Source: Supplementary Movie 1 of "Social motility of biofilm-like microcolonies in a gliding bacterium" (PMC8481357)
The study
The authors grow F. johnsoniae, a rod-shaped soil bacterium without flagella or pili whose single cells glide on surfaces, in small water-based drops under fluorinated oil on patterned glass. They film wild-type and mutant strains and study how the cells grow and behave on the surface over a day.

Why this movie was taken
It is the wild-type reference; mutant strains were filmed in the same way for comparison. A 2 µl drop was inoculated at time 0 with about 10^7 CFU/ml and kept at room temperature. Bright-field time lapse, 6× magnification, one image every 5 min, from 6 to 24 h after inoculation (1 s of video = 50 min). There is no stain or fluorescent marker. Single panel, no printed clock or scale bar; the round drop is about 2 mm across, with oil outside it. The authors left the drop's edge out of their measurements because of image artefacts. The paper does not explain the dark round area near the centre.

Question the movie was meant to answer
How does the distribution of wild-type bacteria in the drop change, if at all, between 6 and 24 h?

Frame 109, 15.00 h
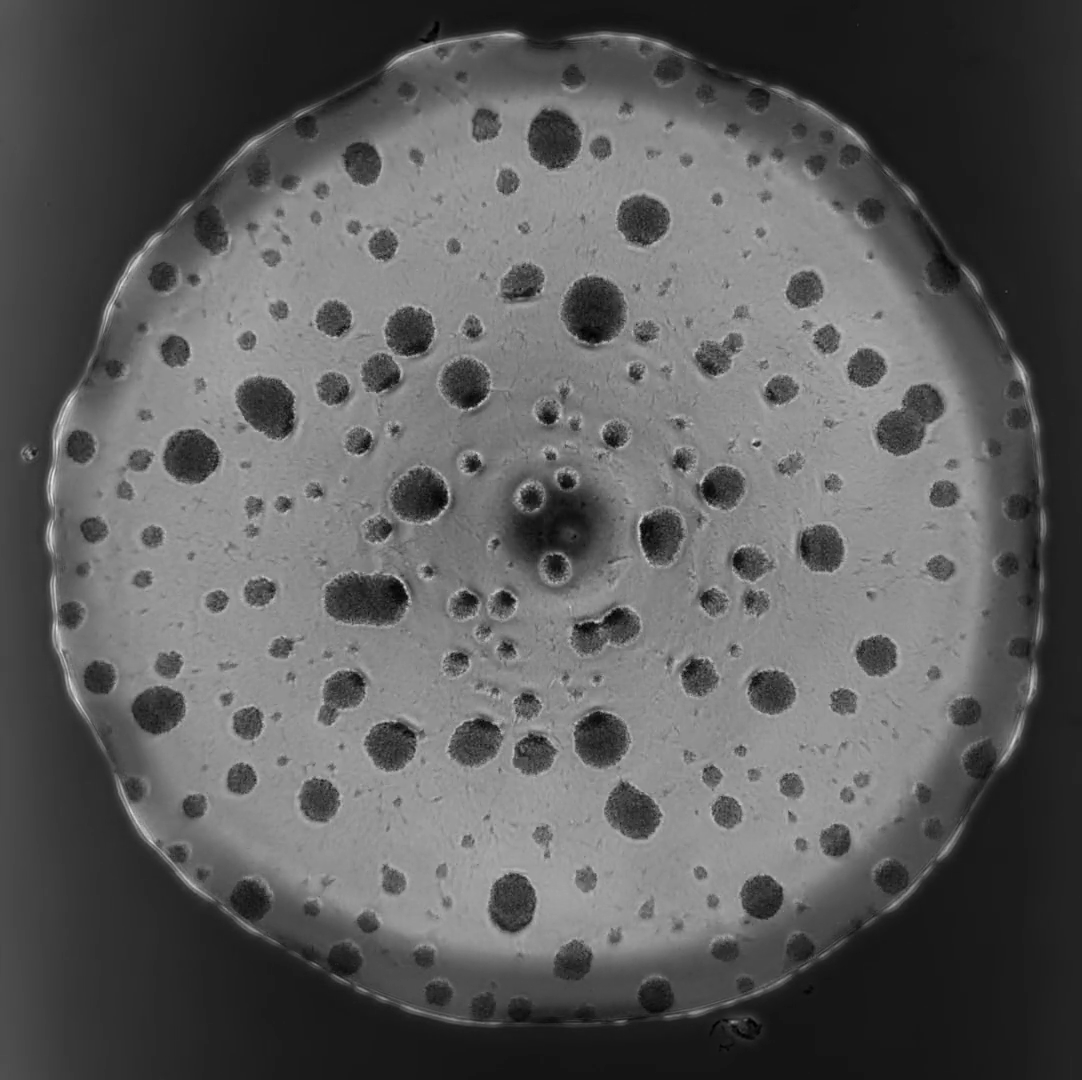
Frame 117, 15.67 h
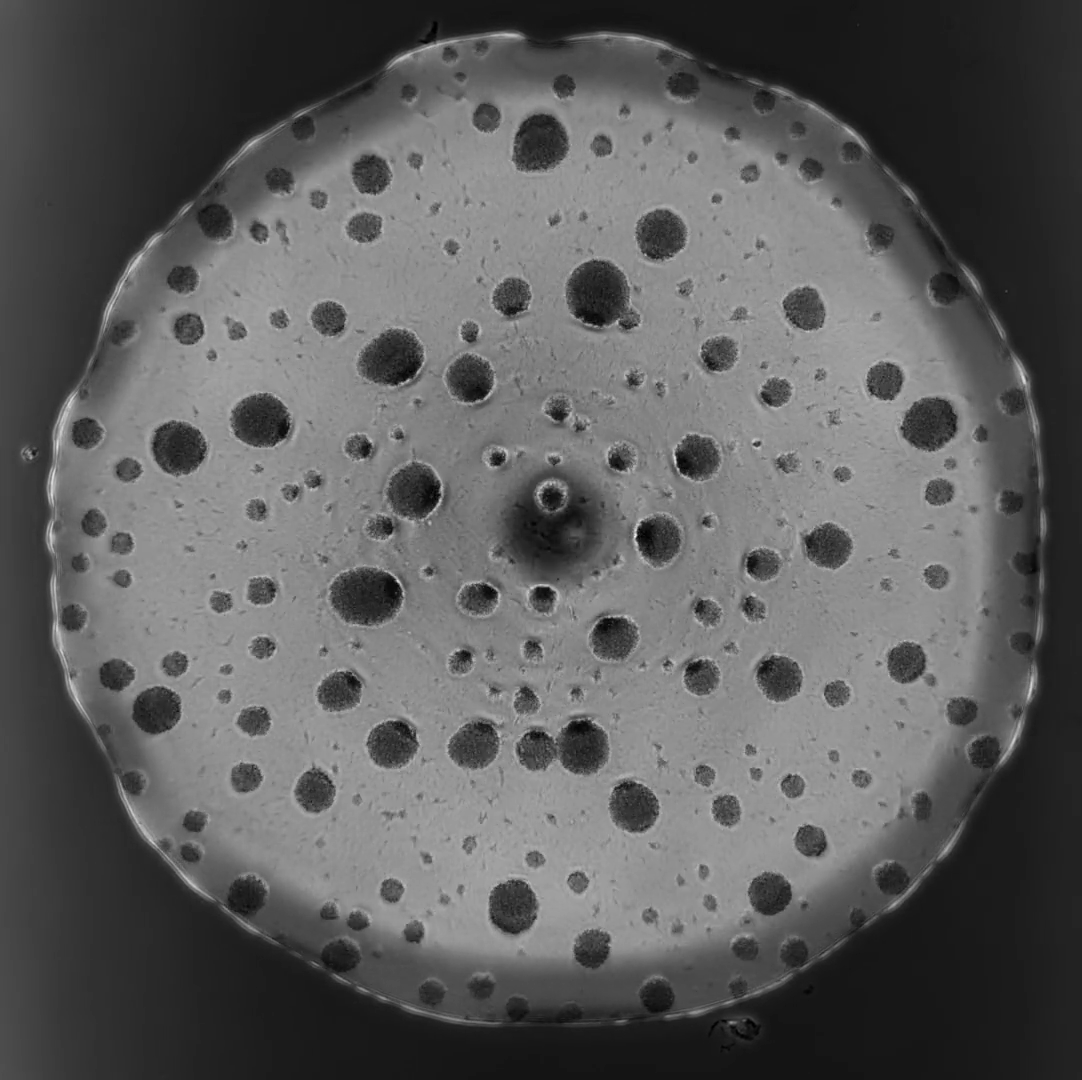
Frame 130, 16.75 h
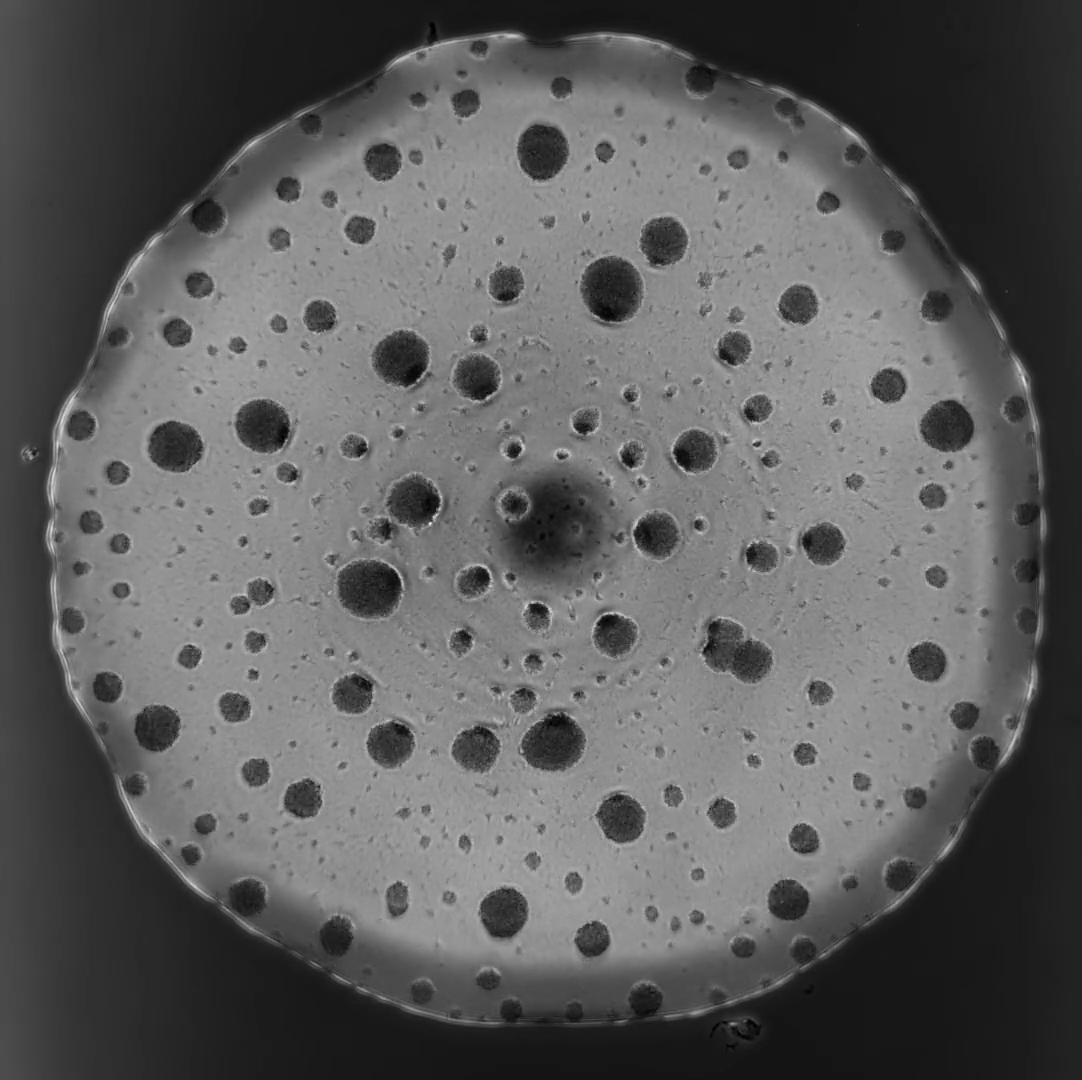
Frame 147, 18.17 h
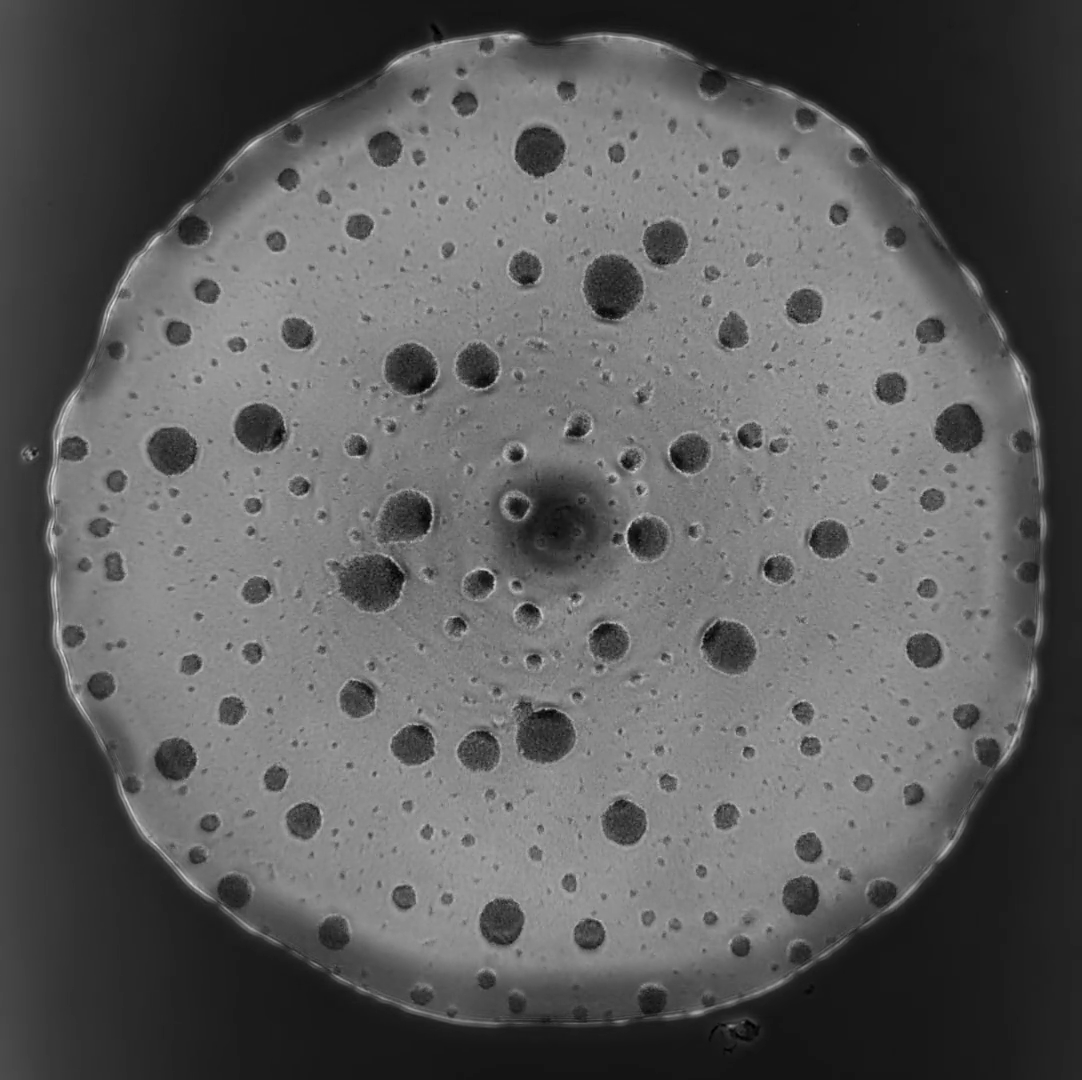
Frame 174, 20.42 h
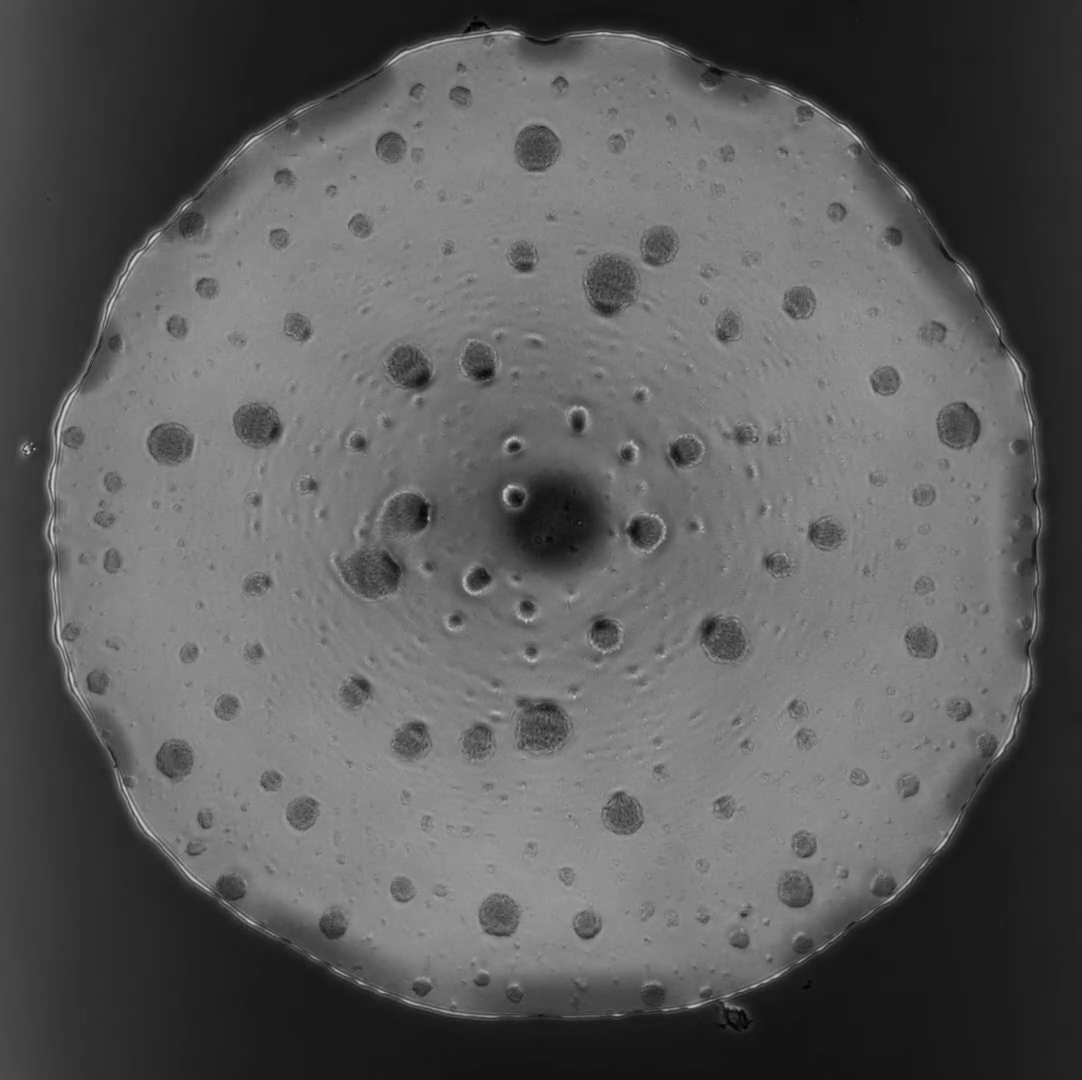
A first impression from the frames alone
Large colonies lose footprint and darkness for hours before visible dispersal. From about 16 h colonies narrow, and from about 17 h they also pale, while their centres hardly move, so changing magnification cannot explain it. Packing or mounding should darken them. Inference: rods may leave slowly, with no departing stream resolved. An alternative not settled by the notes is that the cells themselves become smaller or less refractile on entering starvation, which would shrink and fade a colony without any cell leaving. Either would mean that the programme leading to dispersal starts about five hours before the outlines loosen.

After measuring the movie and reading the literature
Bacterial clumps shed cells before falling apart
From about 16 hours, clumps of a gliding soil bacterium narrow and then pale for hours while the liquid between them darkens by a matching amount, so they are probably shedding cells well before they visibly fall apart, as the authors' own account of late dispersal already implies.

What cannot be shown comes first: no departing cell is resolved and no cells are counted, so shedding is inferred from light lost and gained.

The observation itself is real. In 18 of 18 clean wild-type colonies the footprint is narrower at 16.75 h and again at 19.5 h (median radius 0.945, then 0.79 of the 16 h value). Cores stay dark until about 17 h and fall to 0.59 at 19.5 h; integrated darkness falls to 0.40. Nearby debris and the drop's edge remain sharp. One correction: footprints widen slowly after about 19.75 h. Fringes after about 20.4 h weaken the latest contrast values.

Where does the darkness go? Over 16-21.5 h the gaps darken as the colonies pale, leaving the total constant within 0.011, whichever of five masks is used. Both rates peak at 18-19 h. Such drop-level balance holds during the main loss in 4 of 4 colony-forming drops, though in untreated fjoh_0352 only over the whole drop. Paling in place should have lowered the total. Release is thus the best explanation, at about 75%.

Several measurements weaken it. Sector by sector in wild type, gain barely tracks loss (correlation 0.27); mixing may explain that but was not tested. The colony-less gldD drop has a flat mean gap at 16-18.75 h, yet its sectors diverge from +0.05 to -0.18 by 21.5 h. Late in both CCCP drops the gaps darken by 0.03-0.04 with almost no colony loss, and the wild-type total rises after 22 h. So the background has other sources of change.

Similarity between successive frames inside colonies rises from 0.64 at 16 h to 0.94 at 19.5 h: rearrangement slows as colonies shrink. Narrowing repeats in 15 of 15 colonies in WT+CCCP and 9 of 12 in fjoh_0352+CCCP; untreated fjoh_0352 could not be tracked. Cause, energy need and starvation are untested.

The source paper already dates dispersal from about 15 h, ties diminishing size to it, plots falling diameter and describes suspended cells. Its cell lengths, at 12 and 75 h only, change too little to explain the fading. The nearest results elsewhere are P. aeruginosa aggregates shrinking as culture density rises and V. cholerae biofilms losing peripheral cells first. What remains new is the order of stages and the drop-level balance: a refinement of reported dispersal, not evidence for an earlier separate programme.

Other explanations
1) Cells become smaller or less refractile without leaving (about 15% as main cause). For: gap texture falls 5.5 to 3.3 over 18.8-20.2 h; sector balance is poor. Against: the drop total should fall but does not; gap texture rises (4.5 to 5.6) over 16-18 h while colonies fade; uniform fading cannot reduce half-depth radius. Supplementary Fig. 1 has WT median length falling only from roughly 5.2 to 4.8 µm from 12 to 75 h with near-constant width, too little for a 60% loss, though no 15-22 h sample exists.
2) Focus, lamp or drop shape (about 5% at 16-19.5 h; larger after 20 h). Against: sharp debris and edge, gldD mean. For: gldD sector spread, rim changes, late fringes.
3) Lysis (about 3%): the total should fall; it does not at 16-21 h. Not tested with a dye.
4) Compaction alone (under 2%): core would darken; it pales after 17 h.
5) Colony loss with coincident new growth in the gaps: cannot be excluded as a contributor, since gaps darken without colony loss late in both CCCP drops.

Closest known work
Nearest: PMC8481357 (source; text, Figs 1-4 and Supplementary Figs 1 and 3 opened): reports late dispersal with diminishing size into suspended cells. Left as new: only the measured order of narrowing, paling and widening in 18 colonies, and the drop-level darkness balance.
PMC2677461 (opened): P. aeruginosa aggregates shrink in size and number on starvation while culture OD rises without growth; same optical transfer, other organism and bulk culture.
PMC11627390 (opened): V. cholerae dispersal starts at the periphery for about 3-4 h, the rest compresses, about 25% of cells stay; close to narrowing first with a remnant, but shown by confocal imaging.
PMC7768729 (opened): bright-field V. cholerae biomass peaks at 8-9 h and dispersal ends by 12-13 h.
PMC3419228 (opened): starvation lowers P. aeruginosa biofilm opacity; CCCP largely blocks it (8% versus 53% loss), whereas CCCP-treated WT here still lost about a third.
PMC10936215, PMC8444969, PMC7918930: search openings only.

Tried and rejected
34-colony set with fused or mistracked colonies, replaced by 18. Background by histogram mode was quantised, replaced by gap mean. A check returned nothing, rerun as; a check crashed after the WT tests, rest rerun as a check. Untreated fjoh_0352 tracking failed. Sector balance did not support local transfer. Size dependence is too weak to separate edge erosion from proportional shrinkage (absolute loss rho 0.55, relative radius rho 0.50, n = 18).

